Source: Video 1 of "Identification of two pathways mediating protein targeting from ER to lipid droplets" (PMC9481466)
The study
The authors use RNAi and live confocal imaging in cultured Drosophila S2R+ cells to ask how proteins inserted in the ER reach the surface of lipid droplets. One such protein is the lipid-synthesis enzyme GPAT4.

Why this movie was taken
It is a FRAP (fluorescence recovery after photobleaching) test of GPAT4 mobility in the ER. Cells stably overexpress eGFP–GPAT4 (shown in greyscale) and were kept 20 h in oleate-containing medium, which induces lipid droplets. Three cells are shown side by side: LacZ RNAi (left, control; LacZ is not expressed in Drosophila), Tango1 RNAi (centre; Tango1 is an ER exit site protein) and Rab1 RNAi (right; Rab1 is a small GTPase). Top row: whole-cell view, with a green square marking the photobleached region; scale bar 5 µm. Bottom row: enlarged view, apparently of the boxed region; scale bar 1 µm. Time stamp in mm:ss, 00:00 to 01:00 over 31 frames (about 2 s apart); the caption gives photobleaching at 00:10.

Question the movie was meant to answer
How does eGFP–GPAT4 fluorescence in the bleached ER region behave after bleaching, and does this differ between the three RNAi conditions?

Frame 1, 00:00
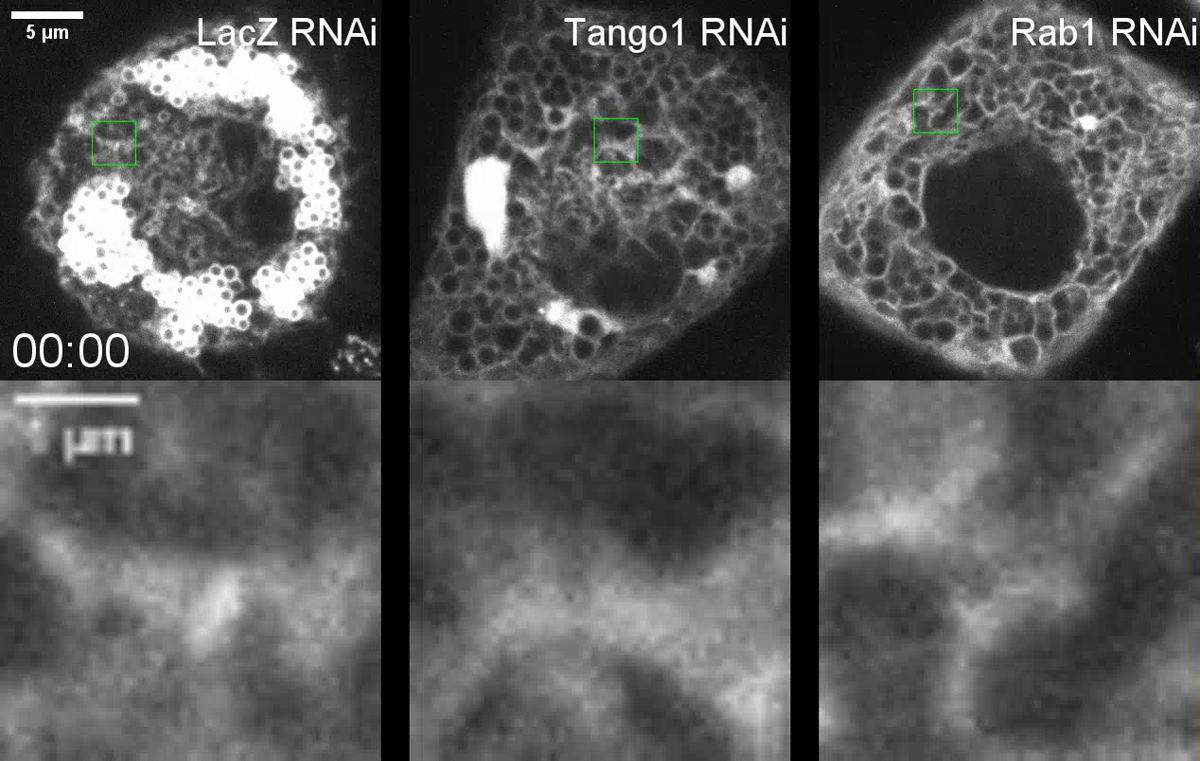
GPAT4, an enzyme of triacylglycerol synthesis, is known from other work to sit in the ER membrane through a hairpin with its soluble domains facing the cytosol. This lets it also sit in the phospholipid monolayer around a lipid droplet. It reaches droplets late, after they have formed, along ER–droplet membrane bridges that need no seipin and involve ER exit site components (PMC12687460). After 20 h of oleate, that step is far advanced in the control cell: eGFP–GPAT4 coats clustered droplets as intense rings around unlabelled lipid cores, while a much dimmer ER network runs between them.

The Tango1- and Rab1-depleted cells have also made many droplets, seen as dark round holes, so they can still store lipid. Their GPAT4, however, remains mostly in a reticular ER that weaves around the droplets, and most droplets lack a bright coat. The few very bright patches, most prominent after Tango1 loss, could be GPAT4-rich droplets or membrane accumulations; this frame cannot say which.

Failed delivery could mean that GPAT4 is stuck in the ER, or that it moves freely but lacks a route out. Bleaching a small patch of ER will test this, because refilling needs mobile, connected protein. The control's ER looks dim only beside its coats: all three boxed regions start at similar displayed brightness, although blurred light from coated droplets may add to the control's.

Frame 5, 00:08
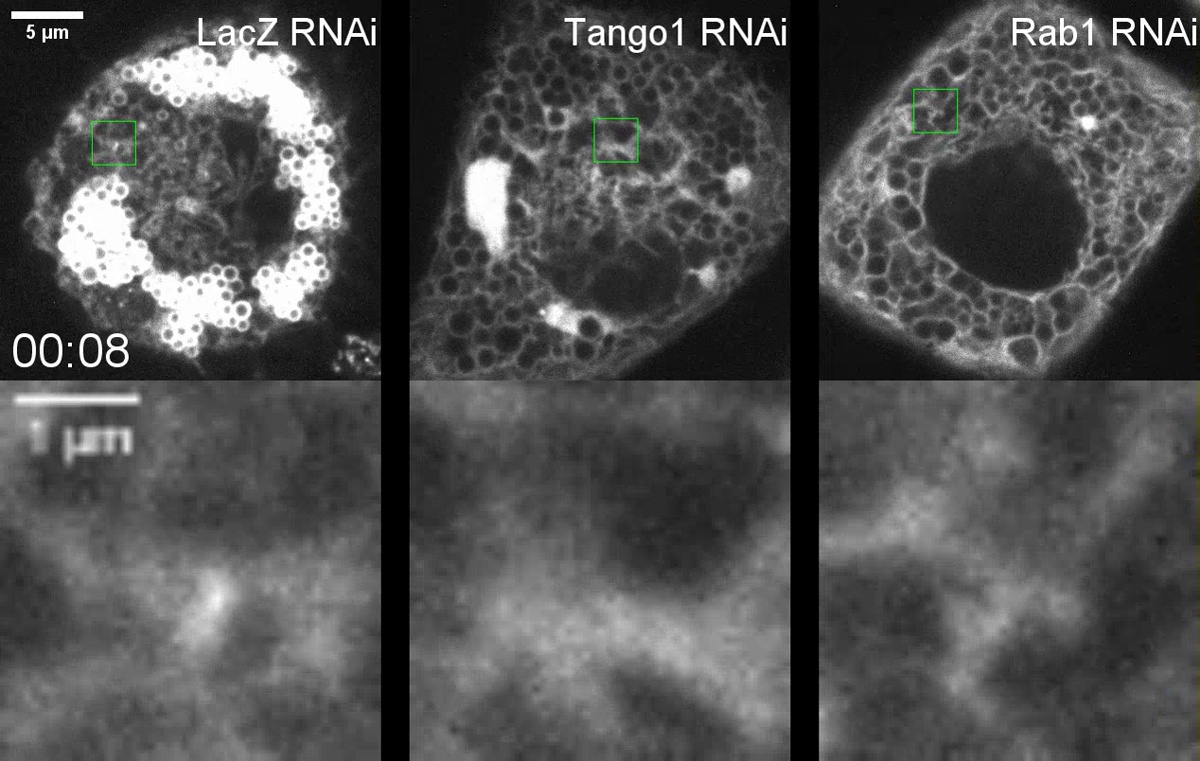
The ER keeps remodelling gently in all three cells, while GPAT4's distribution between ER and droplets stays the same. Within the boxed patches, ER strands shift and change outline by a few tenths of a micrometre over seconds. The junction in the Rab1-depleted cell is redrawn, and the ER band in the Tango1-depleted cell changes shape beside a persistent dark area, probably a droplet. Cytoskeletal forces and jostling by neighbouring droplets probably drive these movements. In the control, a small GPAT4-rich spot in the box holds its place to within about 0.1 µm.

The coated droplet clusters in the control and the uncoated droplets in the knockdowns look unchanged. That fits a distribution already settled after 20 h of oleate. It does not mean immobile protein, because GPAT4 molecules could be exchanging constantly without altering the pattern. The patches lose about 4–16% of their signal in 8 s and the rest of each cell dims by about 10%, so imaging alone bleaches eGFP and will make later recovery look smaller than it is.

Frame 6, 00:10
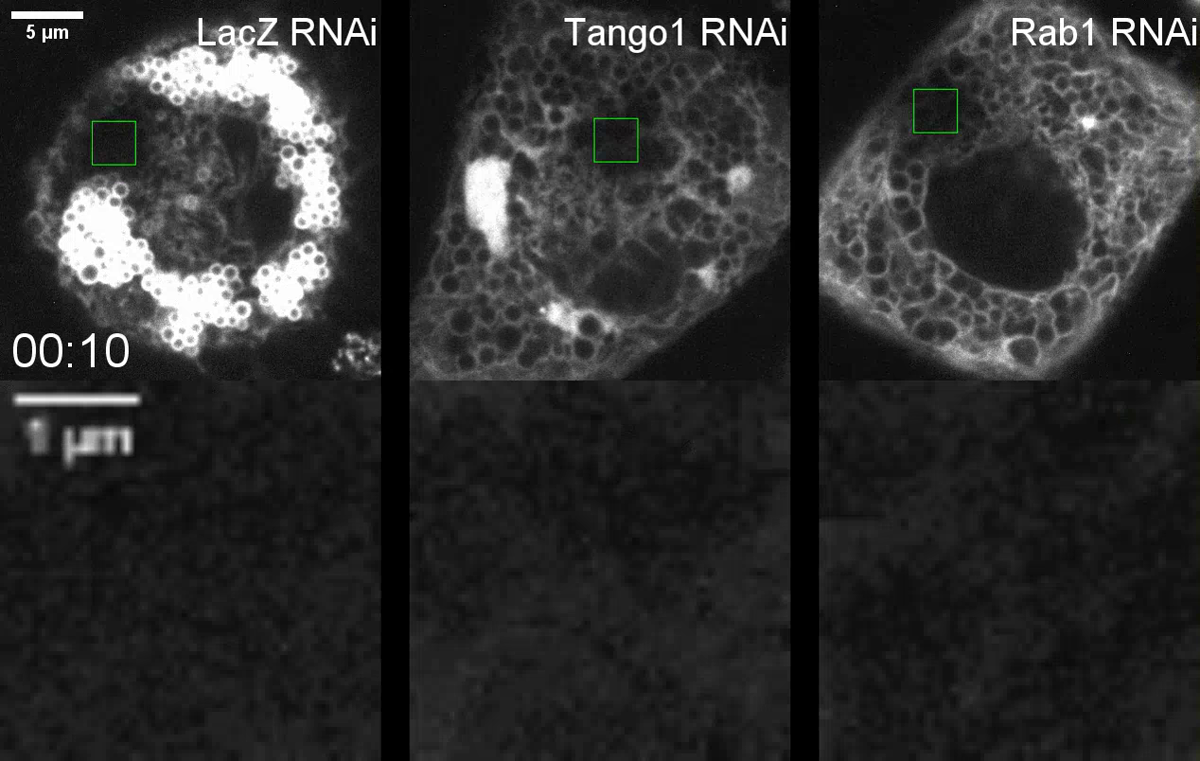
The laser has destroyed eGFP fluorescence in the chosen ER patch of each cell, so the GPAT4 there is now invisible, though probably still present in the membrane. All three patches lose more than four-fifths of their signal, including the small GPAT4-rich spot in the control. Bleaching is permanent for eGFP on this timescale, so substantial recovery would require unbleached GPAT4 to arrive from outside, since new synthesis is too slow.

The ER also dims well beyond each box in all three cells, losing roughly half its signal about 2 µm outside the edge and less farther out. At the diffusion rate measured for GPAT4 in fly-cell ER (about 0.035 µm²/s, PMC3913038), a molecule covers only about half a micrometre in the 2 s between frames. Most of this halo is therefore probably stray bleaching light, with little evidence of mobility in it yet. More distant ER and the control's droplet coats stay bright, leaving a fluorescent reservoir in every cell. Similar bleach depth makes the coming recoveries reasonably comparable.

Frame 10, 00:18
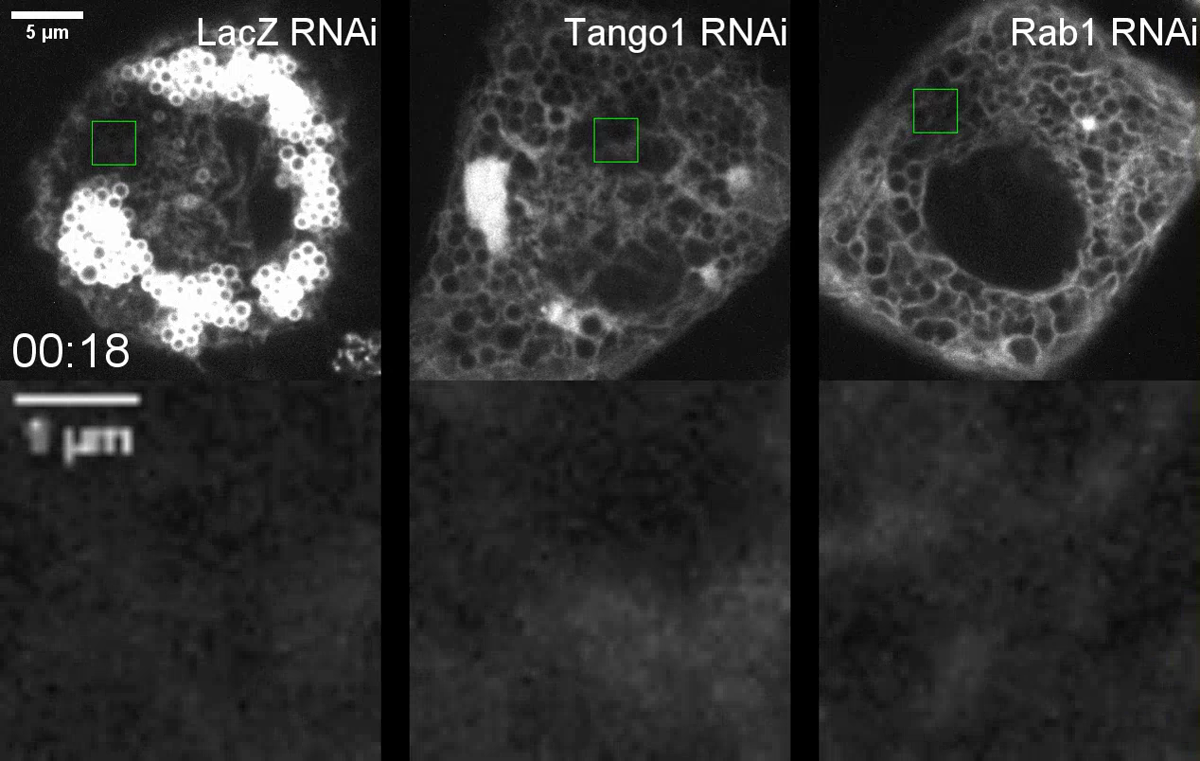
Unbleached GPAT4 is re-entering the bleached ER in all three cells, so at least part of the protein that failed to coat droplets in the knockdowns is still mobile in connected membrane. By 00:18, 8 s after the bleach, about 15% of the lost signal has returned in the Tango1-depleted patch, 17% in the Rab1-depleted patch and 9% in the control. In the Tango1-depleted cell, signal builds from about 00:14 into a diffuse band beside the persistent dark area, which stays nearly empty, as a droplet core should. In the Rab1-depleted cell, faint ER strands reappear over the same seconds. The dimmed ER just outside its box also brightens, while ER 5–7 µm away dims faster than the most distant ER. Bleached and bright molecules are therefore probably mixing sideways, although bright ER drifting into focus could contribute.

Recovery is still far from complete. The depleted zone is wider than the box, so bright molecules must come from several micrometres away. The control patch began as bright as the others, so its smaller return is not explained by a dim starting level. Some of its starting signal may have been droplet-bound or out-of-focus GPAT4 that exchanges slowly with the ER.

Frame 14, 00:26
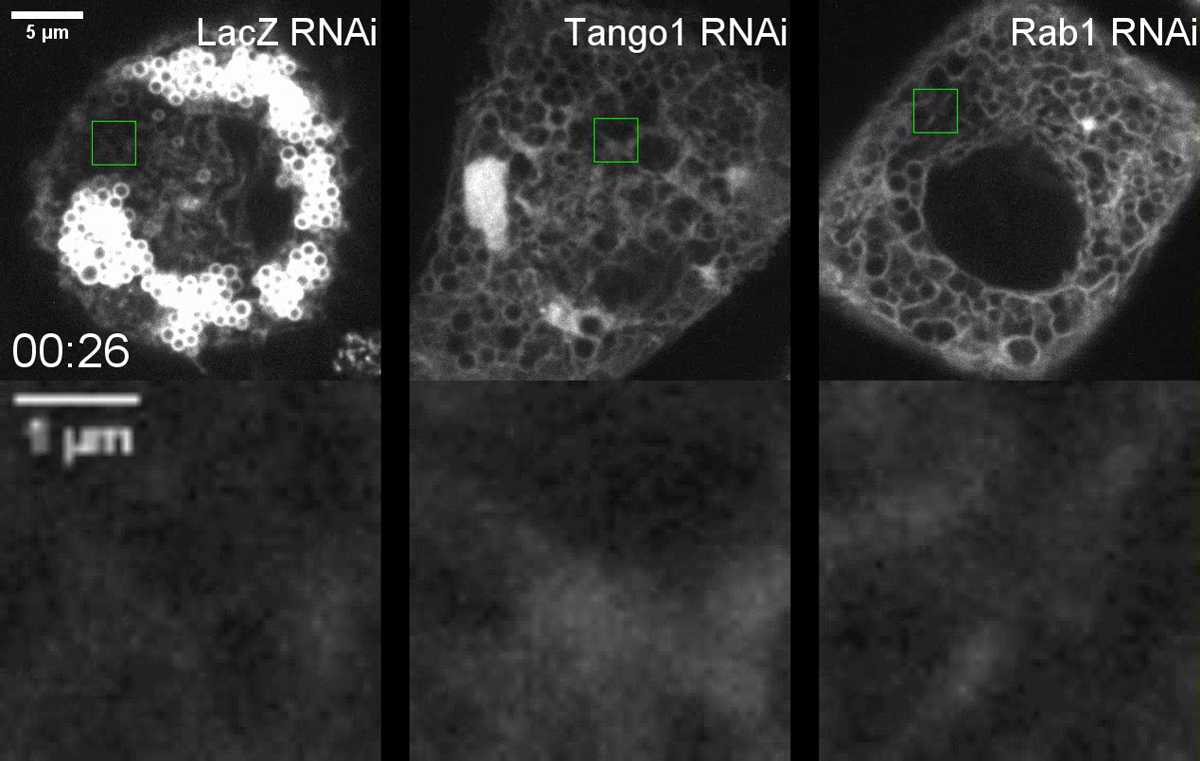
Unbleached GPAT4 keeps flowing into the bleached ER, and its return now traces the membrane network rather than a general haze. In the Tango1-depleted cell, the signal strengthens steadily into a curved band with two arms that cradle the droplet-sized dark area, which still has no coat. In the Rab1-depleted cell, separate strands sharpen, though they waver between frames as the ER shifts. About a quarter of the lost signal is back in both knockdown patches. This pattern fits membrane-bound protein diffusing along connected ER. The box is about 3 µm wide, so at GPAT4's published ER diffusion rate (about 0.035 µm²/s, PMC3913038) refilling should take tens of seconds, which is the pace seen here.

The control patch has regained about 14% of its loss and shows faint but persistent patches of ER signal, so its ER pool is exchanging too. Its coated droplets remain bright. So far, a gross block to GPAT4 movement within the ER looks an unlikely reason for failed droplet delivery after either knockdown, but a modest difference in rate cannot be judged from one cell each.

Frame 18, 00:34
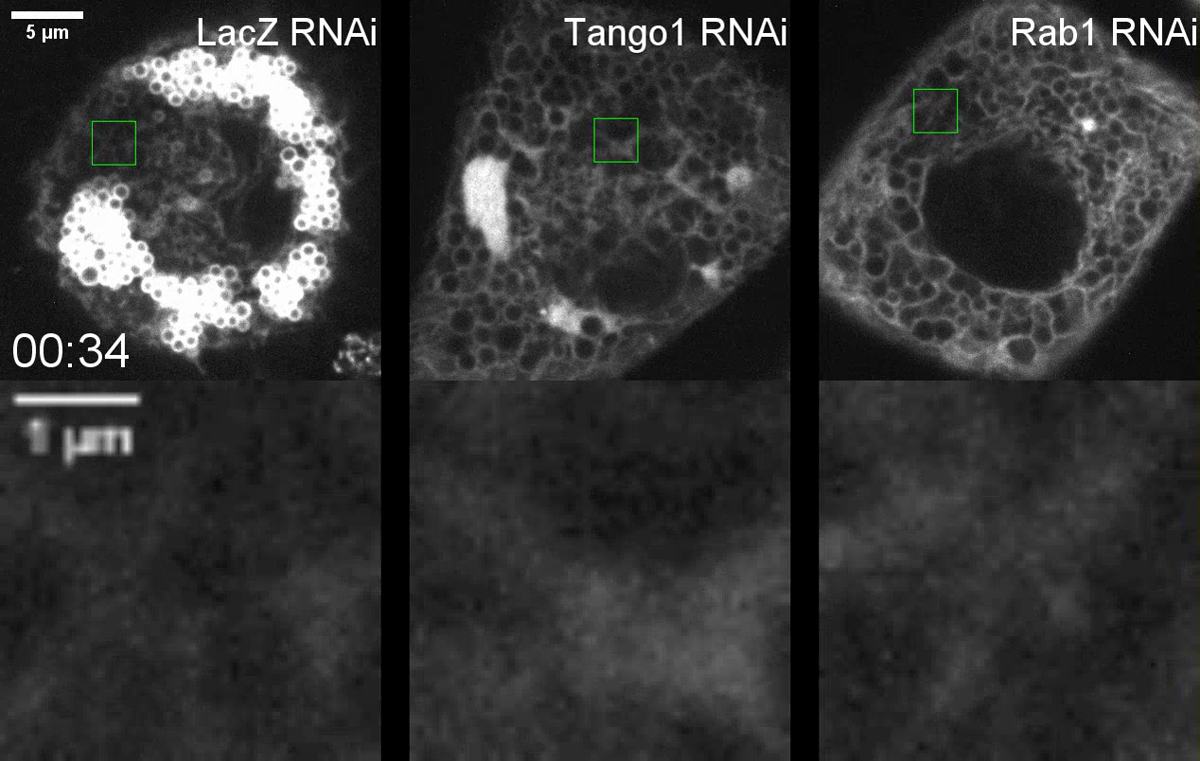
Refilling of the bleached ER has slowed but not stopped, and ER movement now alters the patches as much as newly arriving GPAT4 does. Between 00:26 and 00:34 each patch regains only another 3–5% of its lost signal, reaching about 30% in both knockdowns and 18% in the control. In the Tango1-depleted cell, the band beside the droplet-sized dark area narrows into a V by 00:30, then broadens again by 00:34 with little gain in brightness. In the Rab1-depleted cell, the strands soften into a less contrasted mesh, probably because tubules shift while unbleached GPAT4 continues to spread among them. The control's ER is faint but gains steadily.

Slowing is expected as the difference between bleached and surrounding membrane shrinks, and imaging is bleaching the incoming protein as well. An immobile fraction could also contribute, but eight seconds of wavering signal cannot establish a plateau.

Outside the box, one GPAT4-rich body in the Tango1-depleted cell remains a filled disc rather than a ring, blurring and sharpening slightly. It could be accumulated membrane or a coated droplet cut near its surface, as ER and droplets shift through the focal plane.

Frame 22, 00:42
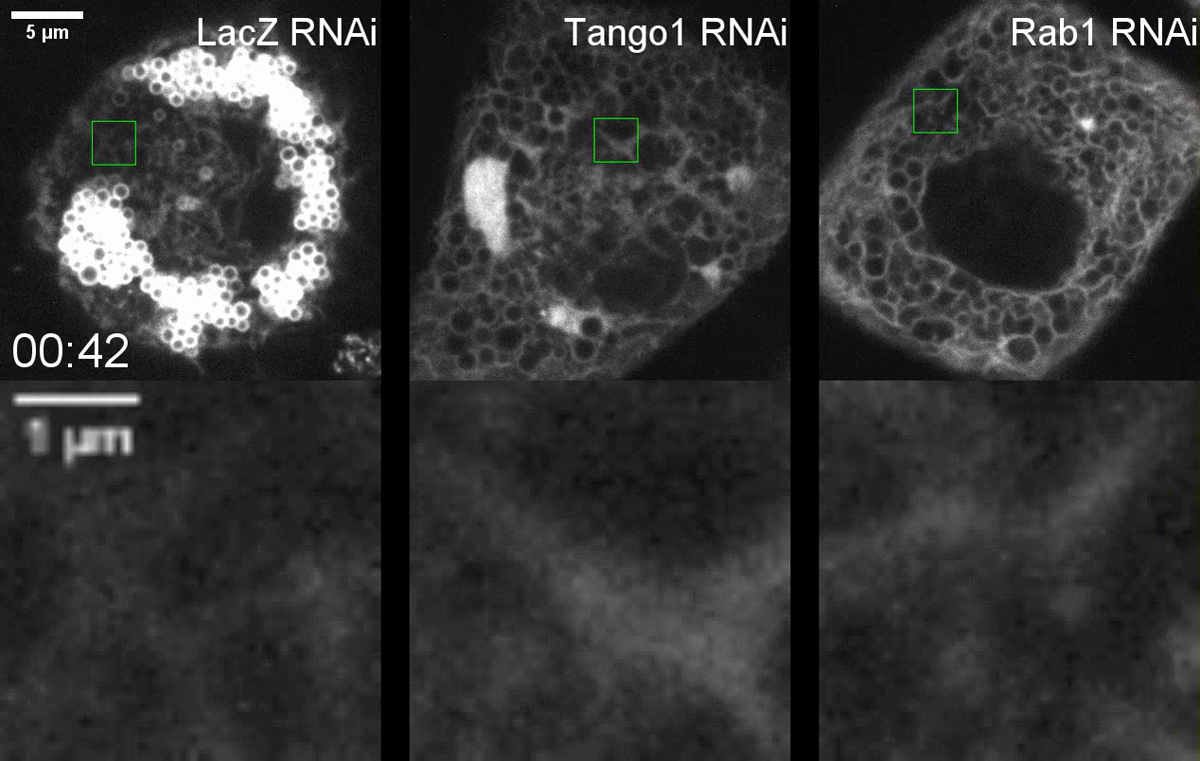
GPAT4 now marks defined ER paths through all three bleached patches, while their overall brightness rises only slightly. In the Rab1-depleted cell, the mesh rearranges by 00:36 into two slanting strands that persist through 00:42 and no longer follow the pre-bleach layout closely. The sharpening therefore probably owes more to ER shifting or coming into focus than to new arrivals. In the Tango1-depleted cell, the band keeps its arms around the dark area and wavers with little gain, as expected for ER squeezed between droplets. GPAT4 thus moves through ER very close to droplets without visibly building a coat. In related work, GPAT4 coats a droplet with a time constant of about 3.6 min once loading begins, after a lag of 1–25 min (PMC3913038), so a minute without loading is suggestive but short.

The control patch shows faint strands bordering darker gaps by 00:36–00:38 and has regained about a fifth of its loss, despite intensely coated droplets a few micrometres away. Droplet-bound GPAT4 may return to the ER only slowly; model membranes show that hairpin proteins find this return unfavourable (PMC7414839), but this movie does not test it.

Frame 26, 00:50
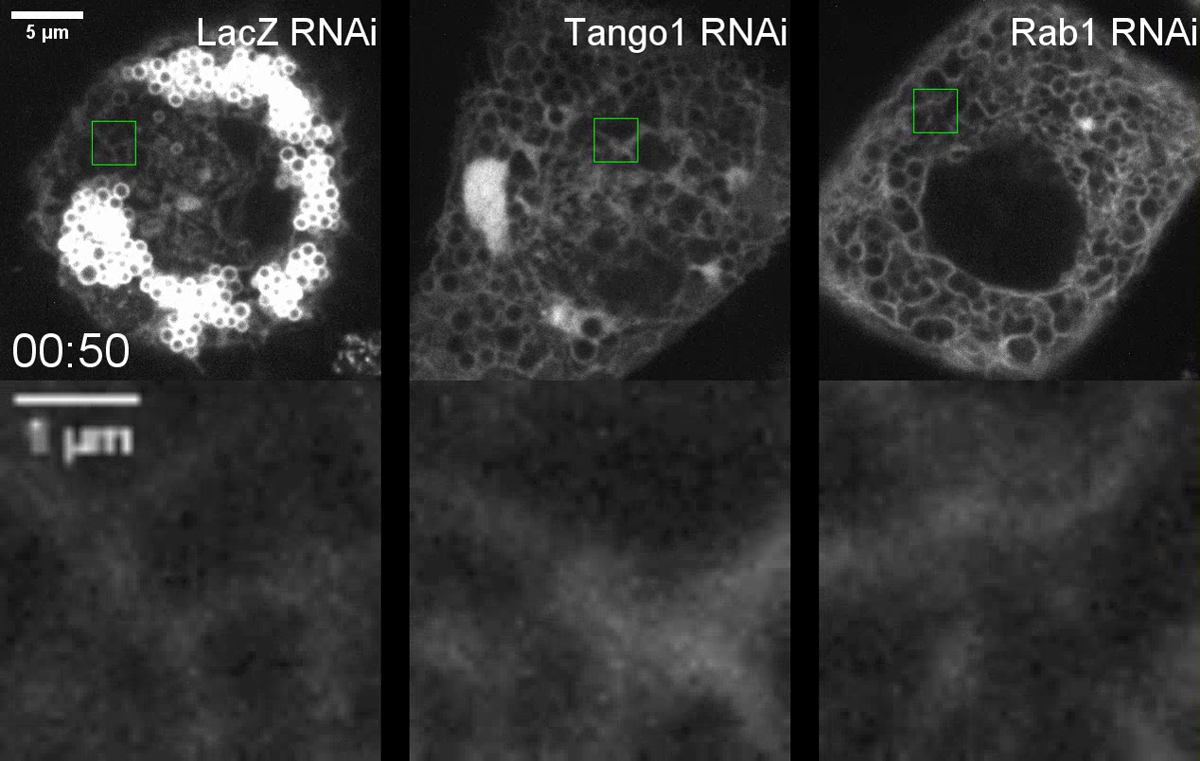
The bleached ER keeps exchanging GPAT4 slowly in all three cells, and the control's network is now easier to recognise. In the control, a slanting strand is clear by 00:46, and by 00:50 other strands border darker gaps. The patch has regained just under a quarter of its loss. Unbleached GPAT4 has therefore re-entered this ER too, although the pre-bleach GPAT4-rich spot has not reformed as a distinct body, so it probably held slowly exchanging protein or has moved. ER shifting into focus could have sharpened the strands.

In the Rab1-depleted cell, the two slanting strands appear joined into one curved path by 00:50. This could be a tubule moving or a connection coming into focus rather than a new fusion. In the Tango1-depleted cell, the band broadens at 00:44 and then narrows again around the uncoated dark area. Both knockdown patches are now about one-third recovered and gain only about 2% in this interval. The surrounding ER is dimming at the same time, so even this small gain means that bright GPAT4 is still arriving, while most of the visible change is ER movement.

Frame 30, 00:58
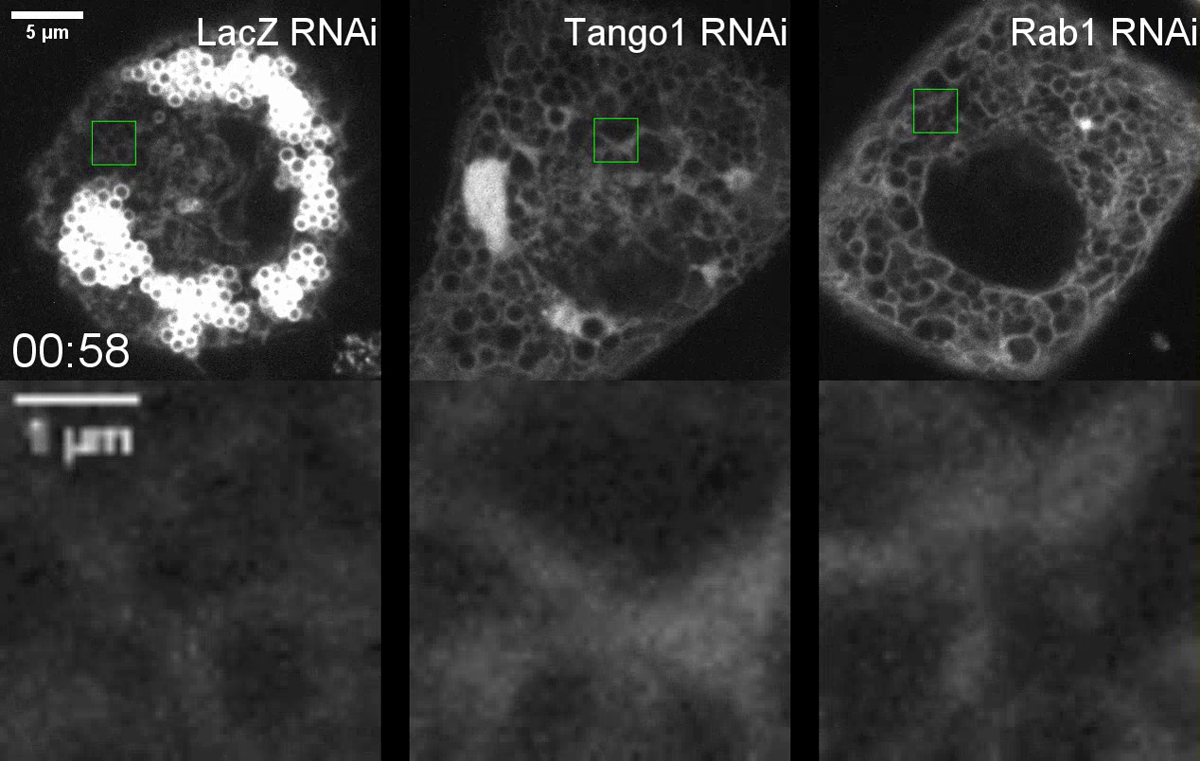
The bleached ER in both knockdown cells keeps a lasting supply of fluorescent GPAT4, now 48 s after the bleach, while the membrane carrying it keeps shifting. In the Rab1-depleted cell, the curved path blurs at 00:52 and then thickens and brightens from 00:54, and the whole patch reaches about 39% of its lost signal. This may reflect further GPAT4 arrival, or a tubule or sheet edge moving into focus. The path's continuity also varies, so its apparent joining was probably not a new fusion. In the Tango1-depleted cell, the V-shaped band brightens very slightly, although the rest of the cell is dimming, and a second dark area, perhaps another droplet, indents it from below. The control's faint strands waver without clear gain.

GPAT4 therefore remains mobile in the ER without Tango1 or Rab1, yet the droplets stay uncoated. This favours loss of a route from ER to droplet, such as the membrane bridges, over trapping in the ER. A companion movie of Tango1-depleted cells agrees: when Tango1 is restored by cell fusion, an uncoated droplet gains a GPAT4 coat within about a minute. Bleaching an ER patch cannot reveal the bridges, and subtle differences in rate need normalised curves from many cells.

